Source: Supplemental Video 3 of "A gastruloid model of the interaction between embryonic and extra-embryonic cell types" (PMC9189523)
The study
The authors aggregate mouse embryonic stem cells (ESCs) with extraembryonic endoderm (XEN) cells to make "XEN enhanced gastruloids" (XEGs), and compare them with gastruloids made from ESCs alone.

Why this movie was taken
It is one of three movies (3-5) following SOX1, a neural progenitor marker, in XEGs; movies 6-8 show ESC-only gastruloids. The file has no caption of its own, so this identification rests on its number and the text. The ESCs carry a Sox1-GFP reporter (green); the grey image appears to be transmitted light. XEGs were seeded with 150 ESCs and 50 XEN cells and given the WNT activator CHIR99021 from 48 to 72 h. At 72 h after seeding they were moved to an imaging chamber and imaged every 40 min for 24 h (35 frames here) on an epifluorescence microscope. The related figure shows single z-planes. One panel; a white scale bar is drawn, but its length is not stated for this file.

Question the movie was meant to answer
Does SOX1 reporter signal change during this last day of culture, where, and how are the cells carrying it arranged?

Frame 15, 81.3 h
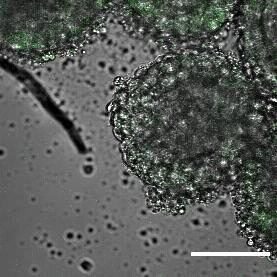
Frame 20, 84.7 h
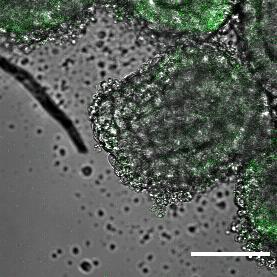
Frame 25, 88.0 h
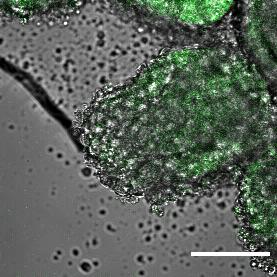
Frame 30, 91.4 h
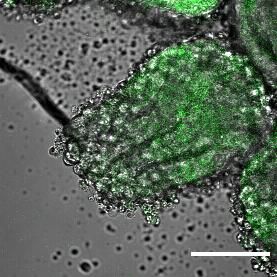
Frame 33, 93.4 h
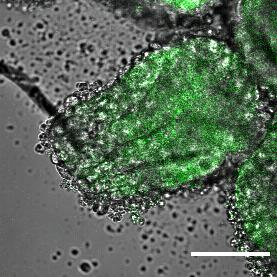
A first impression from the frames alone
An internal slit or tissue interface appears before the strong neural reporter on either side of it, and later bounds the brightest GFP band. A short dark line is hinted at 81.3 h and clear from 82.0 h, when Sox1-GFP in this flank is still weak and patchy. It blurs at 85.4-88.0 h, then stays sharp in the same place from 88.7 h. By 92.7-94.7 h a bright GFP segment lies between this line and the smooth outer margin. The order (structure first, strong reporter hours later) suggests the tissue was already folded or epithelial before it became visibly neural. One guess is an epiblast-like epithelium organised by XEN-derived matrix that then turns on Sox1. XEN cells are known to make basement membrane, and such matrix can polarise pluripotent cells. GFP maturation and accumulation lag could shorten or remove the apparent delay.

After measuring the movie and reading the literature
Tissue cleft visible before neural reporter brightens
In one stem-cell aggregate grown with yolk-sac-type cells, a slit-like line shows inside the tissue about six hours before the neural reporter beside it reaches half brightness, but the reporter rises on a similar schedule in places without that line, and the authors already mark this same line as an epithelium and report that epithelium forms before the neural marker.

What cannot be tested comes first: nothing in this movie marks an apical surface, XEN cells or Sox1 transcript, and the order of events could be followed in one aggregate only.

In that aggregate the line is real. Detector contrast averages 22.5 in the first 14 frames, 32 at 81.3 h, 34.6 up to 88 h and 46.9 afterwards; the height of the best line settles from an SD of 6.3 to about 2 pixels. The onset is softer than the first reader thought. The same box already beat its controls in 9 of 14 earlier frames, a diffuse dark patch is present at 79-81 h, and the line fades at 85-88 h. GFP between line and margin is 12% of final when the line is sharp and reaches half near 88 h. So a visible structure precedes strong, not all, reporter by about six hours.

The timing does not tie the two together. Boxes above and in the centre of the aggregate, away from this line, also reach half-final GFP at 88.0 h, and the two ends do so at 88.7 and 92.0 h. The reporter comes up broadly, and the line is where it later shows a dip.

What the line is has already been said by the authors. Figure 1e shows this aggregate with an arrowhead on this line at 85 and 96 h, called an epithelial structure. The text gives rosettes near 48 h, lumina opening and merging at 48-72 h, and then SOX1, with a basement membrane mostly made by XEN cells. Fixed sections with a straight ZO-1/aPKC line between two SOX2 layers make a slit lumen the likely identity; that is inference. Since lumina are dated before 72 h, and slits lie elsewhere in this aggregate at 73-75 h, an older slit entering the single focal plane is at least as likely as a new fold.

The other movies add little. Both other XEG movies show interior arcs or slits, clear in one and weak in the other, but GFP is bright from their first frame. One of two gastruloids has faint streaks in GFP-negative tissue, so a dark line alone is not specific.

Matrix-driven polarity and lumen formation in mouse ESCs is known, and human neural cysts have a lumen before strong PAX6. What remains new is one local lag, n = 1. The finding is genuine, ordinary and in the source paper.

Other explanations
1. An older slit comes into the focal plane, or is turned edge-on, at 81-82 h (about 0.55 for the apparent onset; compatible with the main explanation). For: single plane, slits elsewhere at frames 2-6, fading and return at frames 21-25, paper dates lumina before 72 h. Against: no abrupt focus change - overall aggregate sharpness stays 12.1-14.9 throughout and shows no step at 81-82 h - and the patch sharpens gradually. A whole-field sharpness value cannot exclude local tilt.
2. GFP maturation or accumulation delay contributes to the 6-7 h lag (about 0.5). For: smooth, near-synchronous rise across most regions. Against: nothing here; needs transcript data.
3. Non-neural cleft or crease between lobes (about 0.15). For: streaks in gastruloid movie 7. Against: GFP on both sides, authors' arrowhead.
4. Optical or compression artefact (under 0.05). Against: stable position and slope, and the paper's own image.

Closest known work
PMC9189523 (source, opened): same aggregate, same line, same order, same XEN basement-membrane idea. Left as new: only the local lag of about 6-7 h, n = 1.
PMC3991392 (opened): Matrigel makes mouse ESCs polarise into rosettes and open a lumen within 48 h, needing beta1-integrin. Same: matrix-driven polarity of pluripotent cells. Differs: no XEN-enhanced gastruloids and, in the passages read, no Sox1 reporter.
PMC3554725 (opened): human ESC cysts have apicobasal polarity and a lumen by day 1 while OCT4+, PAX6 strong by day 5. Same order; differs in species, marker, added Matrigel.
PMC9534772, PMC11469962 (abstracts only): neural tubes in embryo models; order not checked.

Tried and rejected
Wide-box, wide-angle line search picked up edges and texture; narrowed and given null boxes. Beating the null boxes does not date the onset, since 9/14 earlier frames also did. Whole-interior detector across movies gave overlapping contrast/SD (about 1.0-2.9) in all conditions and found the visible line in only some frames of the main movie, so it is uninformative. Order in movies 4 and 5 not testable. 'No GFP before the line' rejected. A GFP rise specific to the tissue beside the line rejected.

